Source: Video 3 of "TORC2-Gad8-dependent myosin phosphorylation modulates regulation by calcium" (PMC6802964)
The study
The authors use biochemistry and live imaging in Schizosaccharomyces pombe to ask how the class one myosin, Myo1, and two calmodulin-like proteins, Cam1 and Cam2, are regulated and how they act during endocytosis and polarised growth.

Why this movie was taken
It is part of the description of Cam2 in living cells, to be compared with similar movies of Myo1 and Cam1. A cam2.gfp cell (Cam2 tagged with GFP, green; no myo1 mutation is given) is on a lectin-coated coverslip in minimal medium at 23°C. Imaging is TIRF, which lights only a thin layer next to the coverslip, so signal moving deeper fades or is lost. Single panel, acquired at 20 frames per second. Scale bar 2 µm; a clock starts at 0 s. The last frame is smoother and has no clock, so it may be a processed or summary image; the text does not say.

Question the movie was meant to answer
Where and when does Cam2 signal appear near the cell surface, and how does it behave over time in brightness and position?

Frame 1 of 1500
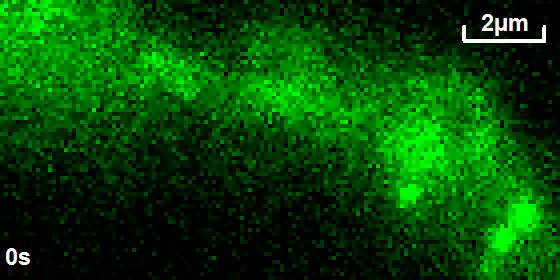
Fission yeast takes up membrane at endocytic patches, where coat proteins and Arp2/3-branched actin bend the plasma membrane inward against high turgor, then release a vesicle. Patches cluster at growing tips and, during division, at the septum. Myo1, a single-headed motor with a membrane-binding tail, works at the base of these patches, tethering actin to the membrane and promoting Arp2/3 activity. Its lever-arm neck binds calmodulin-like light chains: Cam1, the essential calmodulin, and Cam2, which is dispensable for growth in standard conditions. The movie asks whether Cam2 simply arrives and leaves with Myo1 at the membrane, or also travels inward with the internalised vesicle, which in TIRF would appear as sideways movement or fading with depth.

At the start, Cam2 is already concentrated in three compact foci, each roughly half a micrometre across: a close pair, probably near a cell end, and a single one beside a patch of brighter haze. Their size fits endocytic patches or vesicles, but without a Myo1 or actin marker one frame cannot tell which, nor how old each is. The remaining Cam2 signal is diffuse and uneven, probably a cytoplasmic pool plus structures deeper in the cell, with some autofluorescence possible.

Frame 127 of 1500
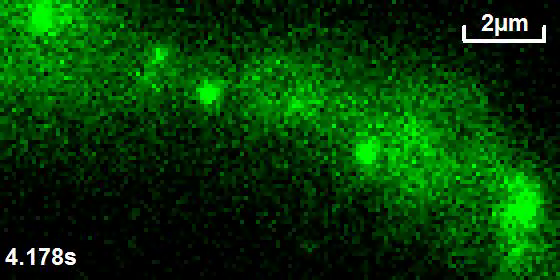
Cam2 foci turn over within seconds and out of step with one another, as expected if each site runs its own endocytic cycle. The lone focus beside the haze keeps its Cam2 until about 1.7 s, slides 0.3–0.4 µm into the haze as it dims, and is no longer distinguishable soon after 2 s. Movement coinciding with fading fits a vesicle leaving the coverslip, though Cam2 could also be dissociating. Other foci persist or brighten, so whole-cell bleaching cannot explain the loss.

New foci then form along the cell. One is visible by 2.8 s and another is clear by 3.5 s; both brighten with little movement through 4.2 s, while a fainter one appears nearby. Staying in place fits Cam2 being recruited to an anchored patch, probably through Myo1, though a vesicle rising toward the coverslip could look similar.

In the close pair, one focus strengthens into a broad, lasting accumulation. Its neighbour shifts about 0.4 µm by 1.5 s but does not disperse: it remains a weaker, separate Cam2 spot through 4.2 s, so the shift alone does not prove that a vesicle was lost.

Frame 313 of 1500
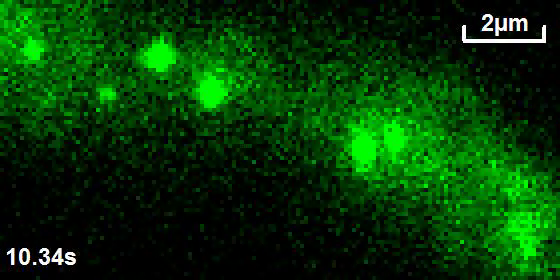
Individual sites along the cell side gather Cam2 over a few seconds and then hold it without moving, which fits recruitment to anchored endocytic patches. Two foci visible at 4.2 s are still within about 0.1 µm of their places at 10.3 s. The faint one noted earlier becomes compact by about 6 s and reaches a plateau from about 7.5 s. In the two established sites the rise takes roughly 2–3 s. Display saturation at their centres hides any further gain except as slight widening. This persistence favours patch assembly over passing vesicles. In other fission yeast work, Cam2 colocalised with Myo1 in all endocytic patches scored (PMC4527290), so Myo1 is the likely anchor here.

New sites start independently: one next to an established focus is faint at about 8 s and strong by 10.3 s, and another emerges from about 9 s. A different focus lives only from about 4.6 to 5.9 s, within roughly 0.1 µm of where the lone focus first stood. A site could be used again there, or a vesicle could be crossing the illuminated layer.

The broad accumulation near the probable cell end weakens after 7.3 s and becomes diffuse, perhaps as Cam2 dissociates or clustered vesicles move deeper.

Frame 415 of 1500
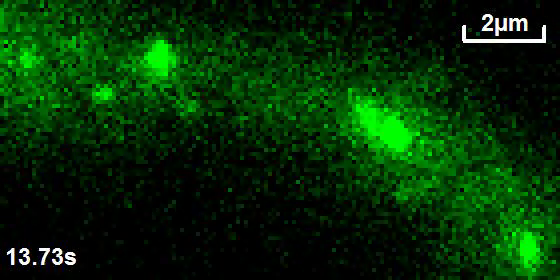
Two established sites now enter a mobile phase, the first good evidence here that Cam2 travels inward with endocytic vesicles. One member of the central pair edges toward its neighbour by 11.4 s, passes beside it at about 0.6 µm from its starting place by 12.0 s, and is about 1 µm inward when it disperses into haze at 12.5–13 s. The neighbour stays put, so the cell itself has not drifted. A second focus holds still until about 12 s, then leaves with its Cam2 still bright: it is about 0.3 µm away at 12.5–13 s and, smaller and dimmer, about 0.7–0.8 µm away at 13.7 s.

Waiting, moving, then fading fits scission followed by Cam2 loss or movement out of the illuminated layer. In other fission yeast work, Myo1 stays on the membrane while the vesicle's actin patch moves inward (PMC4527290), so Cam2 probably does not need Myo1 to stay on the vesicle, though this movie has no Myo1 marker.

Meanwhile, Cam2 condenses into a compact focus in the haze near the probable cell end, while another side focus remains anchored. Signal reappearing beside the central focus at 13.7 s could be a new site or a returning vesicle.

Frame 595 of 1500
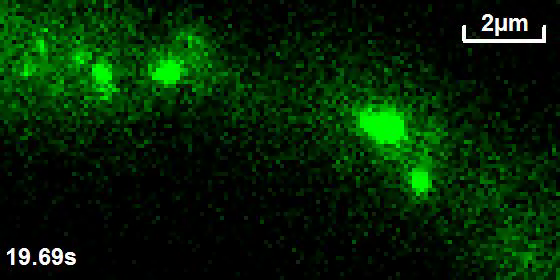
Cam2 now stays detectable on one mobile structure for several seconds, which strengthens the case that it rides on released vesicles. The object that left its site at about 12 s keeps wandering, dimming and recovering, and fades around 16.5–17 s roughly 1.2 µm from where it started. The strong anchored focus it ends up beside then also moves: it smears briefly at 17.5 s, reappears compact and bright, and by 19.5 s lies 0.4–0.5 µm from its old place, although overlap with the first object makes its identity across the smear less certain.

At the cell edge, a second Cam2 focus appears about 0.4 µm inward of an established one at 17.5–18.0 s. Both are bright side by side until about 19 s, when the older one fades. Because they coexist without either moving, a new neighbouring site explains this better than a vesicle pulled inward.

Beside the central accumulation another site forms: weak at 14.7 s, compact by 15.7 s and still in place at 19.7 s, as expected of an anchored patch. The accumulation itself resolves into two overlapping foci by 17 s. The focus near the probable cell end weakens somewhat from 17 s and then loses most of its Cam2 nearly in place just after 19.3 s.

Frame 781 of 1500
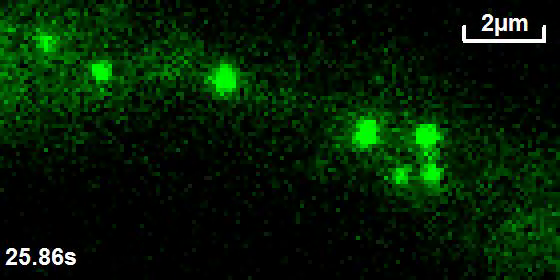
The cell replaces departing Cam2 sites with fresh ones, and the composite central accumulation resolves into a single site. Its two foci lie about 0.6 µm apart at 20.7 s. By 22.8 s only one remains, and it holds both its place and its Cam2 through 25.5 s. Its partner either released a vesicle or lost its Cam2.

Nearby, another focus creeps about 0.4–0.5 µm between 20.7 and 24.9 s, dimming late. That is slower than the earlier jumps, perhaps because actin still restrains the vesicle, although overlapping assembly and loss could imitate such drift. The bright side focus that had already shifted disperses from its position at about 20.5 s; a dimmer compact spot then appears 0.6–0.7 µm away at 21–21.5 s, wanders and fades by 23 s. This could be the same vesicle still carrying Cam2, although a gap in the track leaves that uncertain.

Three new sites gather Cam2 without travelling. One is faint at 20.7 s, strong by 22.8 s and still anchored at 25.9 s; a second builds gradually from about 20–21 s and a third emerges around 22.5 s. The focus that formed just inward of the cell edge also stays within about 0.1 µm, as an anchored site would. This supports stationary recruitment over seconds, followed by movement or loss at independently timed endocytic sites.

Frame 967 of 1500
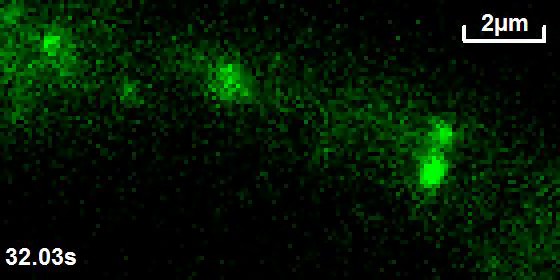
Several sites move from anchored waiting into release, and Cam2 remains detectable on mobile structures for seconds afterwards. The strong focus on the near side of the crowded cluster leaves its place by 26.9 s, shifting about 0.4 µm as it broadens and dims. It wanders farther at 28.0 s and is barely a remnant by 29.0 s, as expected if a vesicle moves deeper while losing Cam2.

A small focus on the side away from the probable cell end offers a longer apparent track. It shifts about 0.3 µm by 28.0 s, then travels nearly 1 µm along the cell by 31.0 s, and is displaced slightly back by 32.0 s. On the way it almost vanishes near 28.5, 29.5 and 30.5 s and brightens again by 31 s. If it is one object, those rebounds rule out steady Cam2 loss and suggest a loosely confined vesicle bobbing in and out of the illuminated layer; a second object appearing at 31 s is the alternative.

The long-lived focus between them stays anchored through 31.0 s, then becomes diffuse within a second, probably starting its own release. In the cluster, one focus elongates from 29.0 s; by 31.0 s only the outer part remains, so either a neighbouring site assembled or Cam2 moved outward. The focus beside it stays strong in place, so bleaching alone cannot explain the nearby losses. A weaker site holds still on the cluster's near side from about 27 to 31 s.

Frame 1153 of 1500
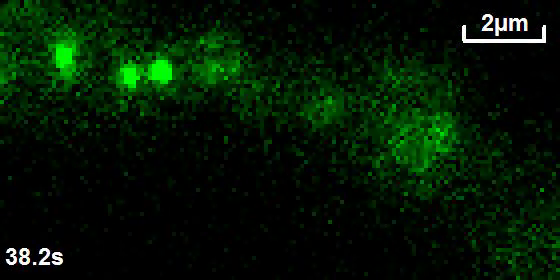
Cam2 recruitment returns to the cortex near the haze away from the probable cell end, which hosted sites earlier, while the long-active cluster empties. One site, weak at 33.0 s, holds its position and gathers Cam2 over about 5 s. A second becomes distinct by 33.0 s roughly 2.3 µm farther along and brightens mainly after 35 s; it appears about 0.5 µm from an older focus that dims and shifts at 32–33 s, so some of its Cam2 may have moved over. A third forms between them, about 0.8 µm from the first, going from barely detectable at 36.2 s to strong by 38 s. All three then stay put, as expected of anchored patches in their assembly phase.

In the cluster, the strong focus shrinks from 35.1 s, shifts 0.2–0.3 µm as it dims at 36 s, and is gone by 37 s. Its neighbour peaks at about 35 s, then broadens into haze about 2 µm across by 38.2 s. That haze could be vesicles just below the illuminated layer or Cam2 dispersing. On the cluster's near side, a weak focus jumps about 0.6 µm inward at 32–33 s, lingers and drifts on as it fades, another likely vesicle. The focus that turned diffuse at 32.0 s becomes a patch of haze without an obvious track, so its release remains unproven.

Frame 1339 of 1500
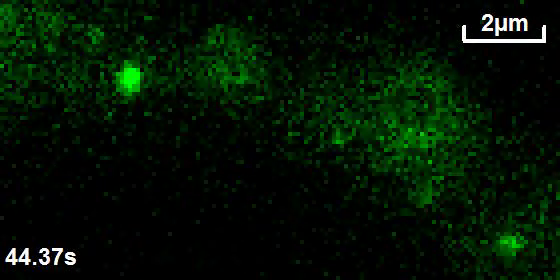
The sites that assembled together near the haze now leave one at a time, so each seems to run its own release clock. The one farthest out along the cell loses much of its Cam2 in place by 39.2 s, shifts about 0.4 µm by 40.3 s and is gone by 41.3 s, as expected if a vesicle leaves while shedding Cam2 or moving deeper. Of the adjacent pair, one stays bright and anchored through 41.3 s, then collapses within a second to a faint shoulder beside its partner, too brief to show whether Cam2 moved or dissociated. The partner stays within about 0.15 µm and is still bright at 44.4 s, so bleaching cannot explain these losses.

Beyond the emptied cluster, a new site gathers Cam2, faint at 41.3 s and compact and stationary from 42.3 s. Two weaker spots appear but do not mature. The cluster's haze persists for 6 s, favouring a deeper or cytoplasmic pool over just-released vesicles.

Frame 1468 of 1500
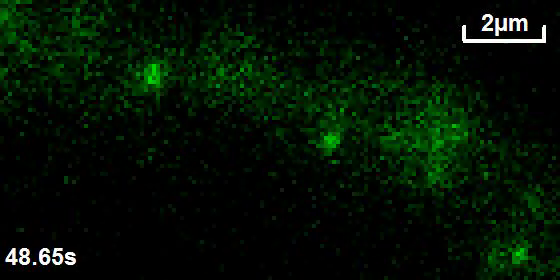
The last strong anchored site near the haze now begins its mobile phase, and Cam2 stays with it as it moves. The focus barely moves until 45.8 s, then creeps about 0.3 µm along the cell by 47.2 s while still bright. It loses more than half of its Cam2 signal by about 48 s, when it lies about 0.5 µm from its anchored position, and by 48.7 s a weak spot is displaced in another direction. Creep followed by dimming and irregular movement fits a vesicle working free of its patch and then shedding Cam2 or sinking deeper, though the final spot could be another structure.

At the margins of the cluster's haze, the two weak spots take different courses. One becomes compact by 45.8 s and persists, fluctuating, within about 0.25 µm, as a patch recruiting Cam2 might. The other stays weak and in place and is lost by about 47 s without travelling, perhaps a site that never recruited much Cam2. The newer site beyond the cluster peaks around 46.4 s, then dims and shifts 0.2–0.3 µm, perhaps an early release.

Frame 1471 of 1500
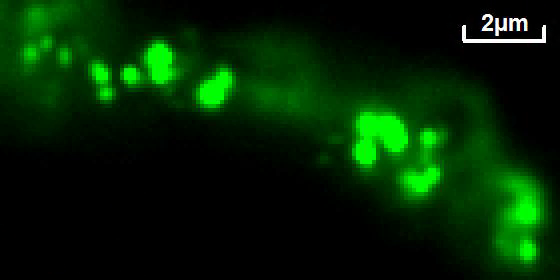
This frame probably sums up where Cam2 spent its time and does not show a new burst of recruitment. Cam2 could hardly build so many strong accumulations in the roughly 0.1 s since 48.65 s, and the missing clock and low noise suggest a time average with rescaled contrast, although the method is not stated.

Read that way, Cam2 returns to or lingers in a few stretches of cortex: the crowded cluster, the sites near the haze and those beyond the cluster. Between them lies a stretch with mostly diffuse Cam2, so endocytic sites are probably unevenly distributed. The cluster had faded to haze by 48.65 s but dominates here, as expected from its long earlier activity. Because the diffuse signal fell almost five-fold during the movie, mostly through bleaching, such an average favours early Cam2. The late spot at the cluster's margin is barely represented, fitting an occupant that was weak as well as brief.

The curved and joined shapes probably combine neighbouring anchored sites with short movements, but order and direction are lost, so this image cannot separate assembly from vesicle release.

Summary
Fission yeast takes up membrane at actin-driven cortical patches, each assembling, bending the membrane and releasing a vesicle on its own schedule. Cam2 foci followed a matching sequence here, although no Myo1, coat or actin marker confirms it. Cam2 was already in three foci at 0 s, and by 4.2 s some had gone while others had formed. From 4.2 to 10.3 s, sites along the cell side gathered Cam2 over 2–4 s and held it without moving. At 11.4–13.7 s, two sites left while neighbours stayed put; one could be followed about 1.2 µm until 16.5–17 s. Other departures followed at 17–20.5 s and 26.9–32 s. Recruitment built a crowded cluster, which still held strong foci at 35.1 s but had become haze by 38.2 s. Meanwhile, two sites near the haze away from the probable cell end strengthened from 33 s and a third formed from 36.2 s. These left one by one, the last creeping at 45.8–47.2 s before losing more than half of its Cam2. The final frame, probably a time average, shows Cam2 concentrated in a few cortical stretches.

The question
The movie answers the question partly. It clearly shows Cam2 appearing as compact foci, repeatedly in some regions, brightening in place over seconds and leaving independently (frames 127–415 and 967–1153). Isolated sites stayed anchored for roughly 8–11 s; the last strong one near the haze was visible from 36.5 to beyond 48 s. Several foci then moved 0.3–1.2 µm and faded, with bright Cam2 still present during early movement (frames 415, 595 and 1468). In the same paper's Myo1 movie, tracked the same way, foci shifted less in their last 2 s (median 0.13 µm, against 0.40 µm for Cam2 here), and other work finds that Myo1 stays on the membrane as the vesicle leaves (PMC4527290). This favours Cam2 remaining on internalised vesicles after Myo1. However, fading cannot separate Cam2 dissociation from inward movement, crowded foci can be confused, display saturation hides peak intensity, and diffuse signal falls almost five-fold, mostly through bleaching, so early and late brightness cannot be compared directly. Without Myo1, the movie cannot show whether they arrive together or separate at release.

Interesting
1. Cam2 sites creep before fading, about 0.3 µm over 1.4 s at 45.8–47.2 s. Actin may still restrain the vesicle, or motion within the patch may precede scission. Confidence is moderate for movement, low for cause. Two-colour imaging with an actin or coat marker, with and without brief Arp2/3 inhibition, would test this.

2. Cam2 stays on some mobile objects for seconds: one travels about 1.2 µm from 12 to 16.5 s, and another apparent track of nearly 1 µm, at 27–31 s, nearly vanishes and rebounds several times. Rebounds suggest bobbing in depth with Cam2 retained. In the paper's two-colour movie, 12 of 19 tracked Cam2 foci ended with little Cam1, so Cam2 may persist without the other light chain. Confidence is moderate for the first track and low for the second, where objects could be joined. Three-dimensional tracking with a Myo1 marker would help.

3. Endocytic sites recur in the same cortical stretches: the cortex near the haze was active at 4–20 s and again from 33 s, while the cluster emptied by 38.2 s. This could reflect alternating polarity, local depletion and recovery of patch components, or simply chance. Confidence is low from one cell. Longer movies of many cells with a Cdc42 activity reporter, compared with random site timing, would test it.

